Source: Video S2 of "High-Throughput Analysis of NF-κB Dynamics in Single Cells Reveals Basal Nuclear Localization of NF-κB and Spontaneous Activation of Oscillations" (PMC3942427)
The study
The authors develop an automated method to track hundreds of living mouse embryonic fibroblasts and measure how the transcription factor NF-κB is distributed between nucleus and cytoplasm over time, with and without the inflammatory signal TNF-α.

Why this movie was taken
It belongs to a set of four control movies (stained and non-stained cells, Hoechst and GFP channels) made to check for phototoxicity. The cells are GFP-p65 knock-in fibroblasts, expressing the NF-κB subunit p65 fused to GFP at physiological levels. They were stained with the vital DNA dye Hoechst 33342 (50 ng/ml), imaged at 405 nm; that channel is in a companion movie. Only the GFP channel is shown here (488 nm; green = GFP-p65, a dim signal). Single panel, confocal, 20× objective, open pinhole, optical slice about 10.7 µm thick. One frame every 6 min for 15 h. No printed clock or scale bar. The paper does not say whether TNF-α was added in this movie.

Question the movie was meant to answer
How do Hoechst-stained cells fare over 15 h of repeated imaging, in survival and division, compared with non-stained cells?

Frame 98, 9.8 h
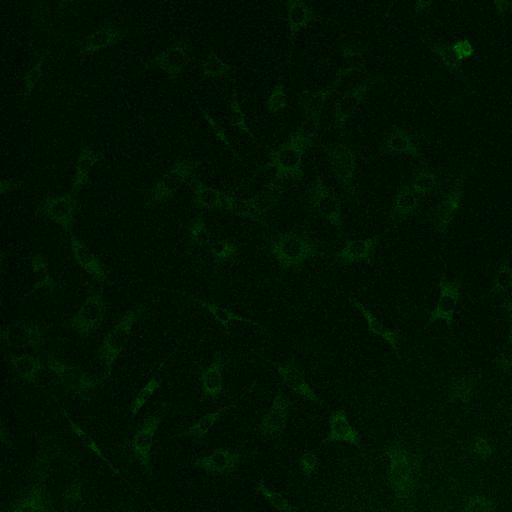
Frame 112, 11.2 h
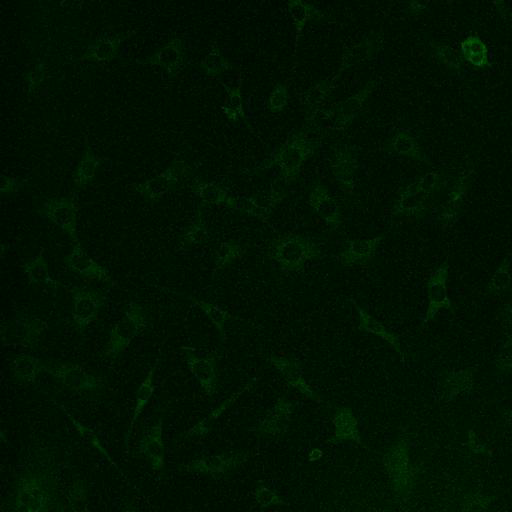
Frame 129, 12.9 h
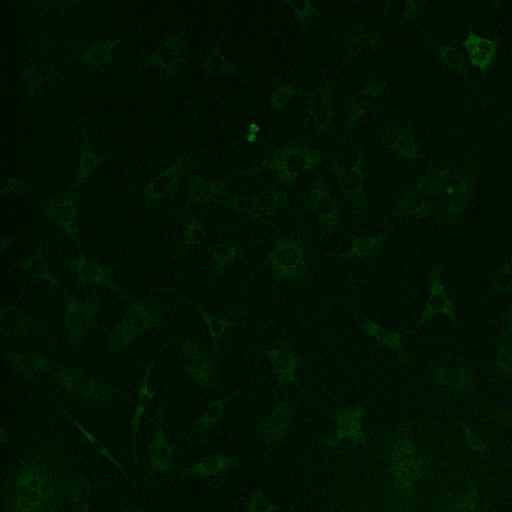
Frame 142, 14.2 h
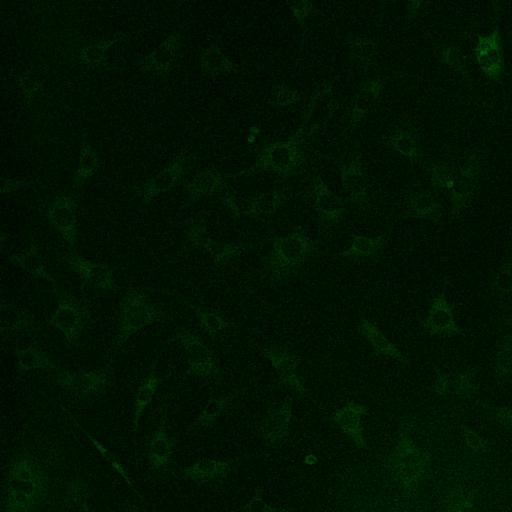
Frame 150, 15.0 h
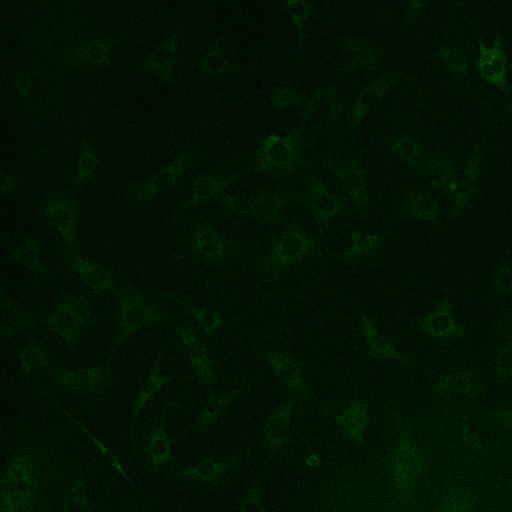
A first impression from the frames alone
One cell shows a slow, isolated, hours-long loss and partial return of p65 nuclear exclusion. Seen: the dark nucleus fades from about 9.8 h, nuclear and perinuclear signal stay level to about 13.4 h, and a faint dark nucleus returns by about 14.2 h, while neighbours keep dark nuclei. Exclusion also weakened briefly in an angular cell near the bottom at about 3.7 h. Established: TNF-driven entry usually takes tens of minutes; genotoxic activation through ATM and NEMO is slower. Inference: a spontaneous or damage-induced NF-kB response. The slow rise fits a genotoxic rather than a cytokine trigger. The small unstable cell is close by from about 9 h, so a local paracrine or contact trigger is also possible.

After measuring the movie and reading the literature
One cell's NF-κB enters its nucleus for hours
In a control movie, one fibroblast's NF-κB filled its nucleus over about an hour and a half, stayed about three hours and partly left again; the source paper already reports spontaneous events like this, and one similar event was seen without the DNA dye.

Three decisive tests cannot be run on this material: a z-stack of the cell, a reporter of pathway activity, and a stained/non-stained event rate. What follows rests on one cell.

The first reader's observation is real. In one angular fibroblast near the bottom of the field the dark nucleus fills in from about 9.5 h, is level with the cytoplasm by about 11 h and partly returns after about 13.7 h. With the nucleus outlined by the companion Hoechst movie, the nuclear/perinuclear ratio goes from 0.41 to 0.98 and back to 0.71, half-rise at 10.2 h, 10-90% rise about 1.4 h.

It behaves as redistribution: nuclear signal doubles while perinuclear signal falls (rho -0.77), and total GFP, cell area, nuclear size and focus are steady through the rise. Some measurements cut the other way. The 0.41 baseline is the cell's minimum; its earlier median is 0.61. Before 8.5 h its ratio rises when the nuclear mask shrinks (rho -0.47), though not later (rho 0.03). The outline changes at onset. The brief 3.7 h event, in the same cell, comes with a smaller nucleus and is not secure. "Isolated" is too strong: a strict rule also flags two other tracks of 50, not checked by eye.

"Spontaneous" fits; "damage-induced" is not supported. The argument that a slow rise means a genotoxic trigger fails, because the paper's Figure 5G shows peaks at about 70 min without TNF against about 30 min at 10 ng/ml. In non-stained S4 one cell loses nuclear exclusion at frame ~108 and regains it by 132-136, so the dye is not required; one cell cannot compare rates. Touching by the small unstable cell is seen only at about frames 126-138, after the plateau began. A diffusible local signal is untested.

The phenomenon is the source paper's headline: 70% of unstimulated cells show a significant spontaneous peak over 15 h, with sizes of 0.06-0.24 (Figure 6). The rise here is about 0.16 in nuclear/total, or about 0.1 from the cell's earlier level, above the 0.06 threshold either way. Video S6 shows a comparable long elevation. The authors leave the cause open. The nearest other paper opened, PMC3855823, models autocrine TNF as a source.

What is left as new is one further instance with a flat plateau. TNF status of this movie is unstated; the absence of a synchronous early response only suggests that none was added.

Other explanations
1. Thicker cytoplasm over the nucleus, shape or focus: about 15% for the plateau, about even for the 3.7 h event. For: outline changes from triangular to square; N/C tracked nuclear area in frames 1-85 (rho -0.47). Against: no such relation in frames 86-150 (rho 0.03), areas, sharpness and total GFP steady; Figure S2 shows little cytoplasm above or below nuclei in this line.
2. Hoechst/405 nm DNA damage as trigger, given real entry: about 7%. For: slow rise. Against: slowness is not specific, since at 0 ng/ml TNF the paper's peaks come at ~70 min versus ~30 min at 10 ng/ml; 1 similar event in non-stained S4; equal death (~5%) and no mitotic defects with and without dye. One S4 cell shows the dye is not required, not that it contributes nothing.
3. Contact with the small unstable cell: about 3%. Touching nuclei only at about frames 126-138, after the plateau began; its nearest nucleus was 35-54 px away at sampled frames of the rise.
4. Local diffusible signal: about 10%, untestable here.
5. Mitosis: rejected; one round, slowly growing nucleus.

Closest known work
Nearest: PMC3942427 (opened; source). Same cell line, dye and interval; spontaneous single-cell nuclear entry of similar size and, in Video S6, similar length. What is left as new: only this one instance and its flat plateau.
PMC3855823 (opened): mainly modelling of spontaneous NF-κB activation by autocrine TNF; reports ~3% of unstimulated 3T3 cells secreting TNF and cites ~20% of unstimulated SK-N-AS cells oscillating. Same idea; no event like this one imaged in the passages read.
PMC4869934 (opened): cell-cycle phase gates the TNF response; stimulated cells.
PMC7532968, PMC4959885 (not opened; search openings): genotoxic NF-κB activation, the first reader's mechanism.
PMC11468280, PMC4916289 (not opened; openings): Hoechst toxicity in live cells; the second reports no significant effect on proliferation or viability at 0.5 µg/ml, ten times this dose.

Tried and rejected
- Ranking N/C rises in 48-50 tracks: top scores include mitoses, narrowing spindle cells and crowded or faint cells. 17 of 50 exceed a rise of 0.3, so that score is not specific and I quote no pulse frequency.
- Stricter redistribution rule: 3 of 50 tracks, including the target; the thresholds were set after seeing the target and the other two were not inspected, so this is not a rate.
- First montage showed wrong cells in all rows but the first; a check repeats it correctly.
- A second S4 cell near (354, 243) is too faint to score.
- Mask-free hole depth: target 0.35-0.44 to ~0.7; S4 cell 0.2-0.35 to 0.71 and back to 0.20. It finds both visible events but drops to 0.39 for the target when the small cell touches it, so it was not used for timing.

